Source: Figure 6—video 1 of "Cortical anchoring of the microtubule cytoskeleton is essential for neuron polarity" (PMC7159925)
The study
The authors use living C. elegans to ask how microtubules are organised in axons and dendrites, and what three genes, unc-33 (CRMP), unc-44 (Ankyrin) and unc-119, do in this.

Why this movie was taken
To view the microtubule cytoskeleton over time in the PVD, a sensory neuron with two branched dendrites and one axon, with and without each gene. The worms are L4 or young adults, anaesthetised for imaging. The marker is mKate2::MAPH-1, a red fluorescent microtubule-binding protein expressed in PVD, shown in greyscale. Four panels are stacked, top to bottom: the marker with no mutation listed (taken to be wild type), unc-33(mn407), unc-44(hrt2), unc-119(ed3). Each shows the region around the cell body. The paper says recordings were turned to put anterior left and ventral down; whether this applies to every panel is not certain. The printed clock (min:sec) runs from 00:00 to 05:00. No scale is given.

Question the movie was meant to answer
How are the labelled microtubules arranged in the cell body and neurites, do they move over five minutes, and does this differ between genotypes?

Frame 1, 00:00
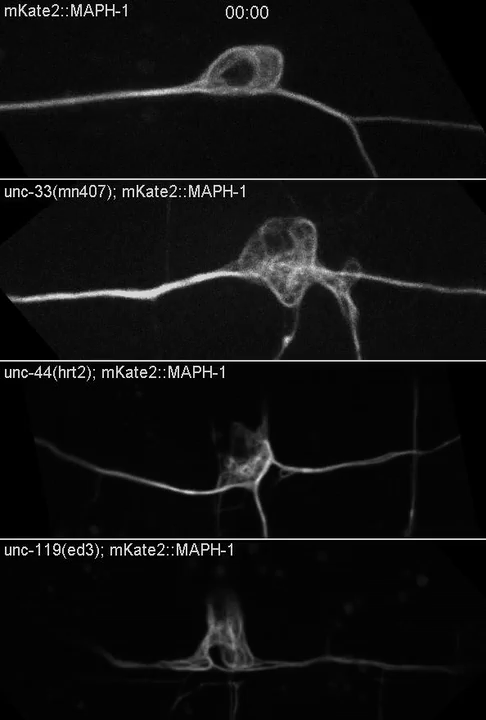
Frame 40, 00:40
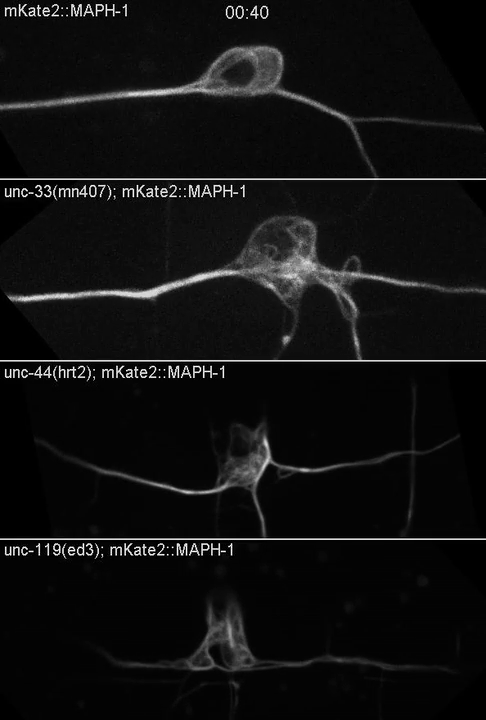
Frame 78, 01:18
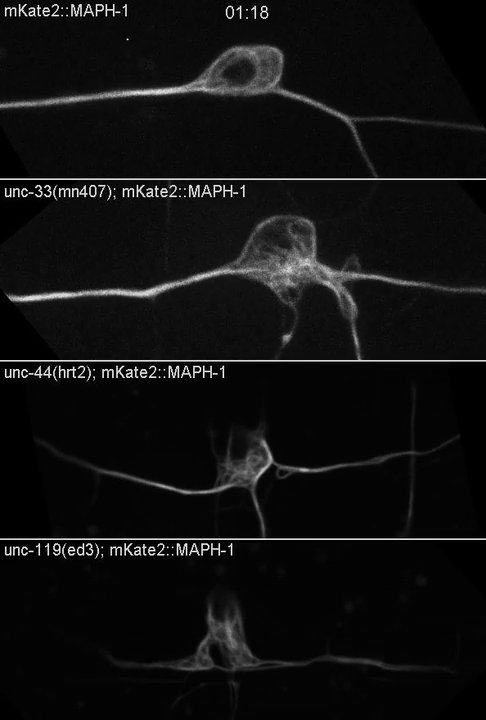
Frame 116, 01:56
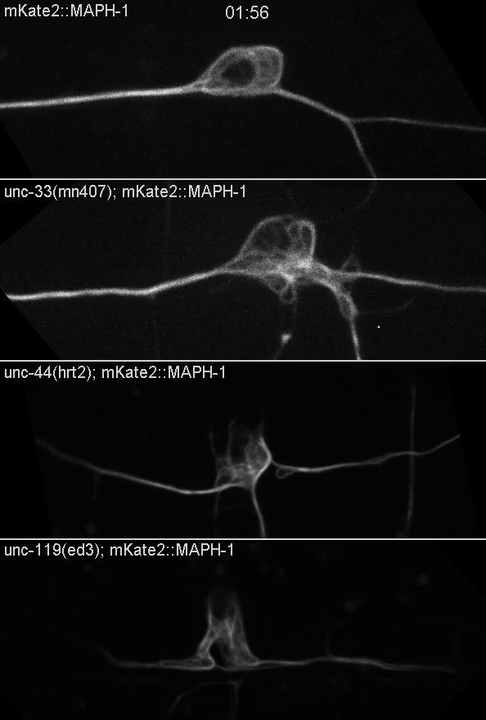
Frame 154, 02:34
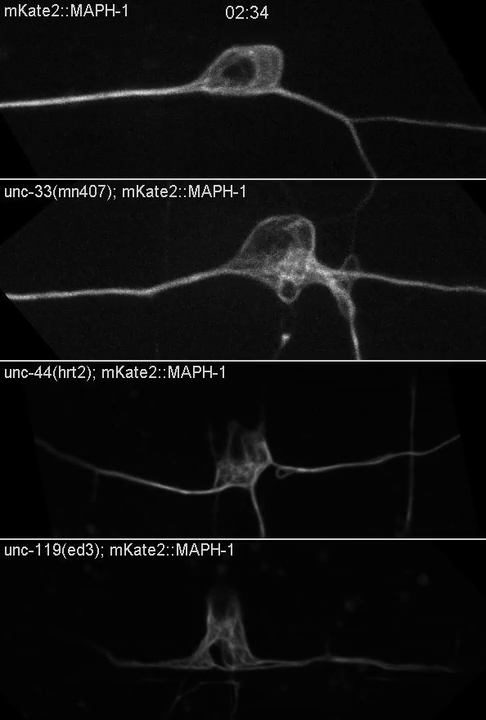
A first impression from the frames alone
An open hook closes into a lasting loop while the nearby soma tangle keeps reshuffling. The filament is a narrow hook at 00:00, becomes a rounded closed loop by about 01:18 and remains at that site to 05:00, changing width. The closing step is not reversed, unlike the soma coils. One possibility is that a free end or slack segment was captured by the neurite bundle, after which the loop is pinned at both ends. Some attachment or physical trap may therefore remain without Ankyrin. A small branch or swelling could also set its shape.

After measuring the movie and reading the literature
Microtubule loop persists where a side branch starts
In one worm neuron lacking Ankyrin, a small loop of microtubules is already closed when filming starts and stays beside a neurite for five minutes while faint filaments run out from its corner, which fits the microtubule buckling at branch points that the authors already reported from this movie.

Two things cannot be tested here: there is no membrane marker to show where the loop sits, and nothing in this cell shows what force made it. Everything below about cause is inference, from one unc-44 cell.

The loop beside the posterior neurite is real and lasts the whole five minutes, but it does not close during the movie. Enlarged, it is already a small triangle with a dark middle at the first frame. A test for a dark area walled in by signal finds one at 150 of 150 distinct time points, far deeper than on neighbouring neurites. The same test follows the loss of a loop in the unc-33 cell, so it can see loss. The loop widens over about 75 s, narrows at about 150-240 s and widens again. Focus is steady during the early widening, less so after 210 s.

The first reader missed a faint filament leaving the outer corner of the loop and curving towards the ventral neurite, in two passages at about 40-110 s and 130-150 s, besides an early extension before 30 s. This suggests the mouth of a thin side process.

Two comparisons support buckling. The unc-33 cell has a similar loop at the base of a side branch; a filament appears in that branch at about two minutes and the loop flattens. In Figure 6—video 2, photoactivated microtubules in one unc-44 cell fold at a junction into a hairpin and a ring, then pull out. The one wild-type branch point has no loop. Other results limit this: the unc-119 cell and other side branches of the unc-44 cell show no such loop, and two photoactivated cells with mutated unc-33 only kink or bend. The ring in video 2 is brief, so the long life of this loop is unexplained. Trapping by the shape of the branch base would be enough; a remaining attachment is possible but nothing requires it.

The source paper already reports microtubule buckling at branch points from this very movie, and entry into side branches. Figure 6 shows side-branch entry and sliding; its supplement and Figure 7 show plus-end growth and the role of kinesin-1, tested in unc-33. Curling after loss of a cortical linker is also known from Drosophila shot neurons.

What is left is small: one loop's persistence and its faint filaments. The idea that it stores slack for the side process is not supported by its size or its brightness. Whether the filament slides or grows cannot be told with this label.

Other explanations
1. A free end captured during the movie, leaving a loop pinned at both ends (first reader): about 5%. Against: closed in 150/150 time points including 0 s. Capture before filming cannot be tested. 2. Residual molecular attachment without Ankyrin: about 10-15%. For: the loop stays 5 min while the video 2 ring does not. Against: a passive trap is enough, and the unc-33 loop is lost (Ankyrin is not the mutated gene there, so this is a weak argument). 3. The loop is microtubules hugging the wall of a swelling or branch base: about 40% as a contributor to shape, overlapping with the best explanation. For: fixed place, webbed triangle. Untested without a membrane marker. 4. Rotation or focus change makes the rounding: about 15% for the first 90 s, because the neurite width is flat then; more likely after 210 s, when it widens. Rotation in depth is not excluded. 5. Tail made by polymerisation and loss from its trailing end, not sliding: about 40%. Plus-end growth and sliding both occur in this mutant; the label covers the whole lattice and there is no scale, so they cannot be told apart. 6. Noise, compression or splicing: under 2% for the loop; the tail is only about 3-9 grey levels over background.

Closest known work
Nearest: PMC7159925 (source, opened): same movie, reports buckling at branch points and side-branch entry. Left as new: only the 5 min persistence of one loop and the 2 faint filament passages from it, in one cell. PMC9320987 (opened by word search): microtubule curling in axons of Drosophila neurons lacking Shot, and bundled loops in growth cones; same kind of disorganisation after loss of a cortical/actin linker, but different linker, cultured cells, not branch points. PMC7904166 (opened by word search): UNC-33 bundles PVD microtubules; its discussion accepts the anchoring model; no passages on loops or buckling returned. PMC12933142 (search abstract only, not opened): curled microtubules in axon swellings after GSK-3beta changes.

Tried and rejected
First kymograph crop missed the loop. First unc-33 lumen box and wild-type montage were misplaced and were redone in a check. The wild-type box gives a constant depth of about 4 grey levels although the pictures show no loop, so the wild-type absence rests on the pictures. Coupling of lumen size to tail: weak. Loop emptying as filaments leave: not supported (fixed box, so drift is a confound). Focus as cause of the early rounding: not supported. Speed in µm/s: no scale.

